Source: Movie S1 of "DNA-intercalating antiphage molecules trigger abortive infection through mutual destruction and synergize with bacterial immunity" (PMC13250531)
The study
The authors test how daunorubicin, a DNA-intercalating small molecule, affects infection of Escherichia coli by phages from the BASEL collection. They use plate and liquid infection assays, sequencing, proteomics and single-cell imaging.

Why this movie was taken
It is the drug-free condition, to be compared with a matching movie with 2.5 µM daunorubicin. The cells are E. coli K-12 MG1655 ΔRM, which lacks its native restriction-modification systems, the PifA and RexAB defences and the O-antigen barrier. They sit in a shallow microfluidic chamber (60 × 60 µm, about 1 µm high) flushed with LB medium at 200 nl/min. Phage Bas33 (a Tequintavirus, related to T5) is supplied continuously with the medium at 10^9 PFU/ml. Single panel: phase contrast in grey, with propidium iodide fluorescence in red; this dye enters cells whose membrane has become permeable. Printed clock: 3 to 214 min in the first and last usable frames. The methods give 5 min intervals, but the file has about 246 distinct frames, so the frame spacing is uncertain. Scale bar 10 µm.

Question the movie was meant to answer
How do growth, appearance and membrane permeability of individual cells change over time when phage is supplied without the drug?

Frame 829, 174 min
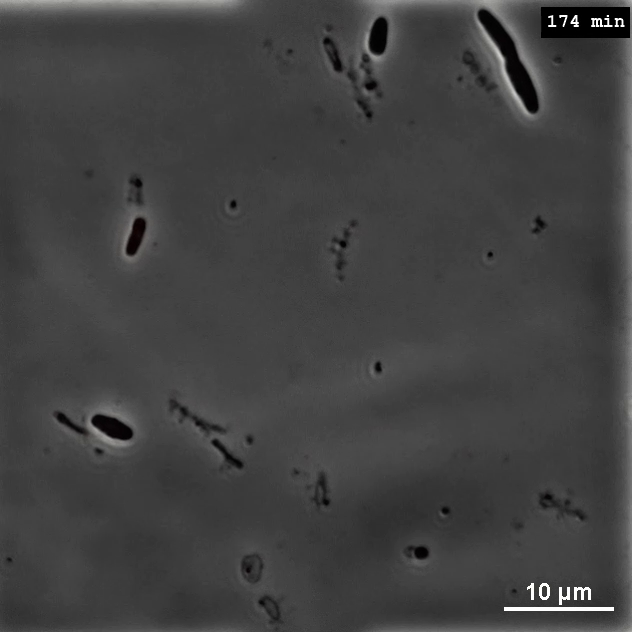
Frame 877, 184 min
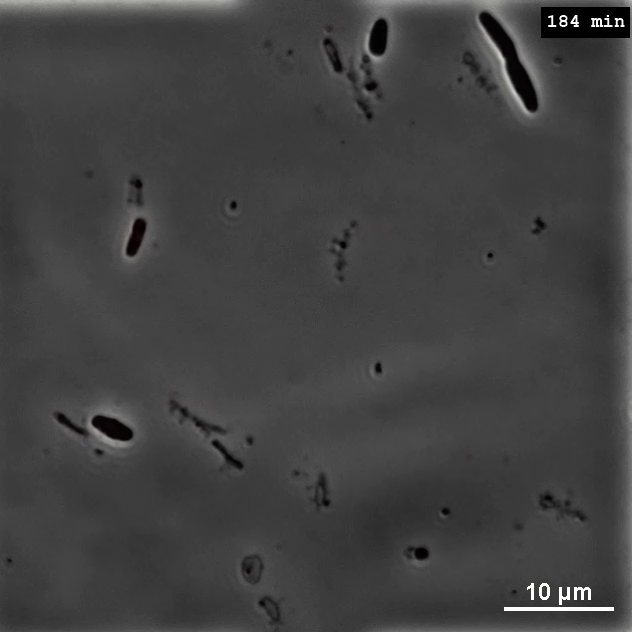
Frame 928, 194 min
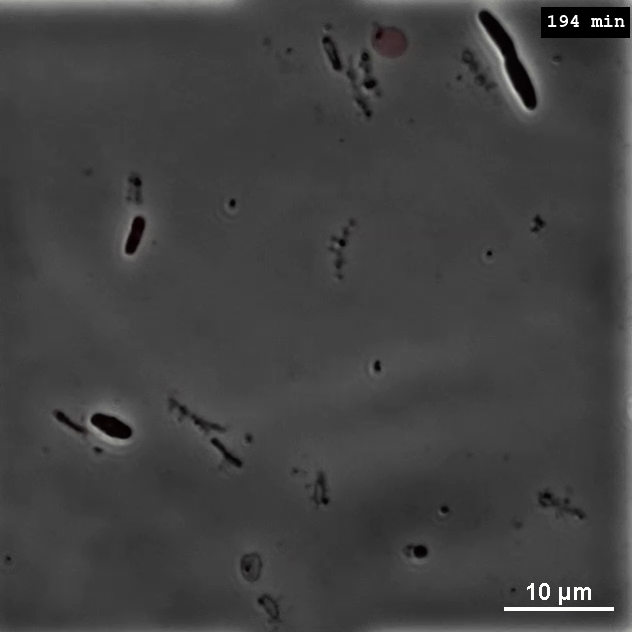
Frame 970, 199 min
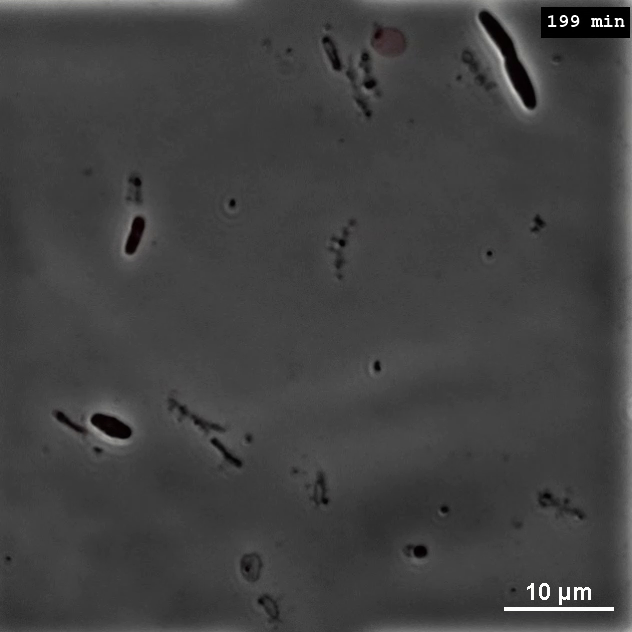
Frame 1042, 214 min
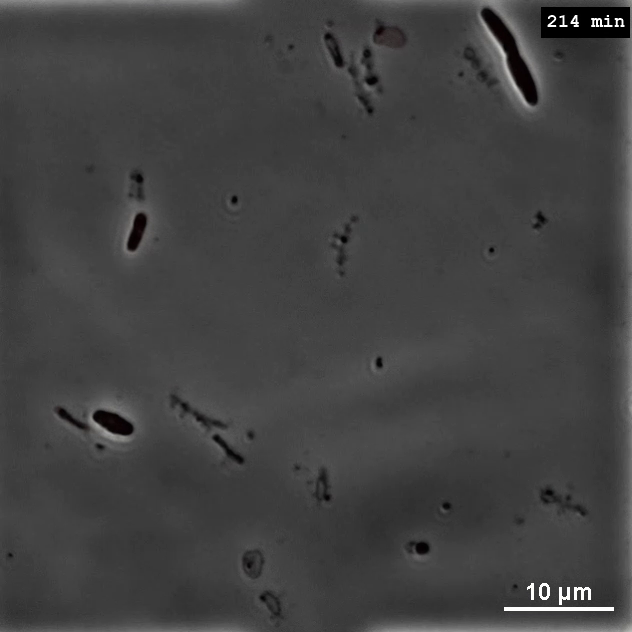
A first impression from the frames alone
Very late wall failure produces a single round, propidium iodide-filled body, unlike the empty ghosts of earlier bursts. Seen: the cell is dense and dye-free until 184 min. By 189 min it is a sharply edged, evenly stained round body about 3 µm across with a dark remnant on its rim. It deflates slowly and then flattens by 214 min. Established: Gram-negative lysis needs disruption of the outer membrane as well as holin and endolysin, and in lambda, loss of the spanins leaves spherical cells that do not burst. Inference: this cell may have had its wall cut while the outer membrane failed to open, a spanin-failure-like ending, and its nucleic acid was not degraded or could not escape. Delayed wall failure in a damaged, non-productive cell is the main alternative.

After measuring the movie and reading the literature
One late-dying cell leaves a round, dye-filled bag
In one of 14 E. coli cells seen to burst under phage exposure, a cell that had stopped growing turned, after about three hours and within five minutes, into a pale round bag that held a nucleic-acid dye and slowly shrank; 12 of the other 13 left ghosts with no measurable dye.

The cause cannot be tested here: there is no membrane or wall label, no image between 184 and 189 min, no lysis mutant, no drug-free replicate. What follows is a description of one cell, with an inference.

A lytic phage must open inner membrane, wall and outer membrane to leave its host. In this drug-free movie 14 cells visibly lose their density, usually becoming collapsed ghosts between images about 5 min apart. In 12 of 14 the ghost holds no dye above its surroundings; one rod ghost stained for about 10 min; one, the latest, became a persistent dye-filled round body.

That cell shows no net growth from 54 to 114 min, swells slightly, and has no propidium iodide (PI) signal through 184 min. At 189 min it is pale, smooth-edged and stained, about 7.5 um2. Integrated dye is level for one interval and then falls from 108 to 34 units as area falls to 3.1 um2; a stained rod nearby in the same movie stays level, so this is not bleaching. Dye and phase outlines agree.

The first reader's contrast needs narrowing. Three of the 13 other ghosts are also oval or round with dark remnants. Widening and growth arrest also occur in cells that ended otherwise. With one burst after 119 min, lateness cannot be tied to form. At 189 min the body is a bulge beside a faint ghost, merging by 194 min, and in a chamber about 1.03 um high it is probably a disc.

Inference: the wall failed locally, membrane bulged and closed, and a leaky bag held part of the nucleic acid. A spanin failure is not excluded but weaker. Lambda spanin mutants become spheres bounded by intact outer membrane and T5 is listed among spanin-bearing phages, yet this body is PI-permeable, phase-pale and lies beside a ghost. Whether a phage enzyme cut the wall, whether the cell was productively infected, and whether its DNA was degraded are unknown; PI also binds RNA (established knowledge).

It does not recur in the one other movie, which has the drug and one clear burst. The paper does not show it: Fig. 2C crops out this cell and ends earlier, single-cell PI traces cover only the drug condition, and Fig. 3F ends at 40 min. The nearest opened paper shows rounding before lysis in wild-type T7 (106/118) and T4 (21/103) infections. What remains is a single example, in a T5-like infection, of a round body that holds dye for at least 25 min: a new case of a known kind, of modest interest.

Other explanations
1. Spanin-failure-like ending with an intact outer membrane (first reader). FOR: lambda spanin mutants end as spheres bounded by intact outer membrane; T5 is listed in spanin families. AGAINST: PI entered, most phase density was lost, and the bulge sits beside a ghost, more like rupture and re-closure. Decisive test (outer-membrane label) not available. About 0.12.
2. Ordinary lysis stopped or slowed at a stage others pass quickly. FOR: 3 of 13 other ghosts are oval or round with dark remnants; T7-infected cells round before lysis in 106/118 and T4 in 21/103. AGAINST: none of those 3 ghosts holds dye at any sampled time, and this body lasts at least 25 min. A stained stage under 5 min would be missed. About 0.35; overlaps with the best explanation.
3. Abortive or non-infectious wall failure after long arrest. FOR: no growth for over an hour, isolated timing. AGAINST: no direct evidence; two other late survivors took up dye slowly as rods (5.2 and 4.6 by 204 min). About 0.3.
4. Artefact (misregistration, drifting debris, bleaching). AGAINST: dye and phase outlines move and deform together at six time points, and the crescent is present in phase. Under 0.03.
Likelihoods overlap and do not sum to one.

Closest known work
Nearest opened: PMC8289217, wild-type T4 and T7 on MG1655. Same: rod-to-sphere change around phage lysis (21/103 and 106/118). Differs: membrane dye FM1-43X, spheres then lyse; no dye-retaining body in the passages read.
PMC10865782 (opened), lambda: spanin-negative cells become spheres with intact outer membrane; with EDTA, polar and sidewall blebs precede lysis. Differs: mutants or EDTA, no PI in the passages read.
PMC6139136 (passages opened): spanin survey listing T5; knockouts give fragile spheres. No T5 imaging.
PMC10896071 (passages opened): P. aeruginosa spheroplasts before explosive lysis under levofloxacin, with PI. Different organism and trigger.
PMC9842612 (opening only): impermeant DNA dye follows phage lysis.
Left as new: one instance, in a T5-like infection, of a round body that holds PI for at least 25 min while shrinking.

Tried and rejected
First event table used crop centres shifted by a sheet title offset; discarded and redone, then tested against a local ring. Dark areas that merge touching cells in a check are not used. Misregistration, bleaching and debris rejected as sources of the red signal. Rejected as distinguishing marks, because other cells share them: round outline, dark remnant, prior widening, growth arrest. The search for round stained objects in Movie S2 flagged objects of aspect ratio below 1.4; those in the viewed area were dense rods, their masks widened by colour bleed; flagged objects at the image edge were partial cells and not judged. Literature searches found no description of T5 lysis morphology or of PI-filled round phage-infected E. coli; this covers only openly licensed papers.

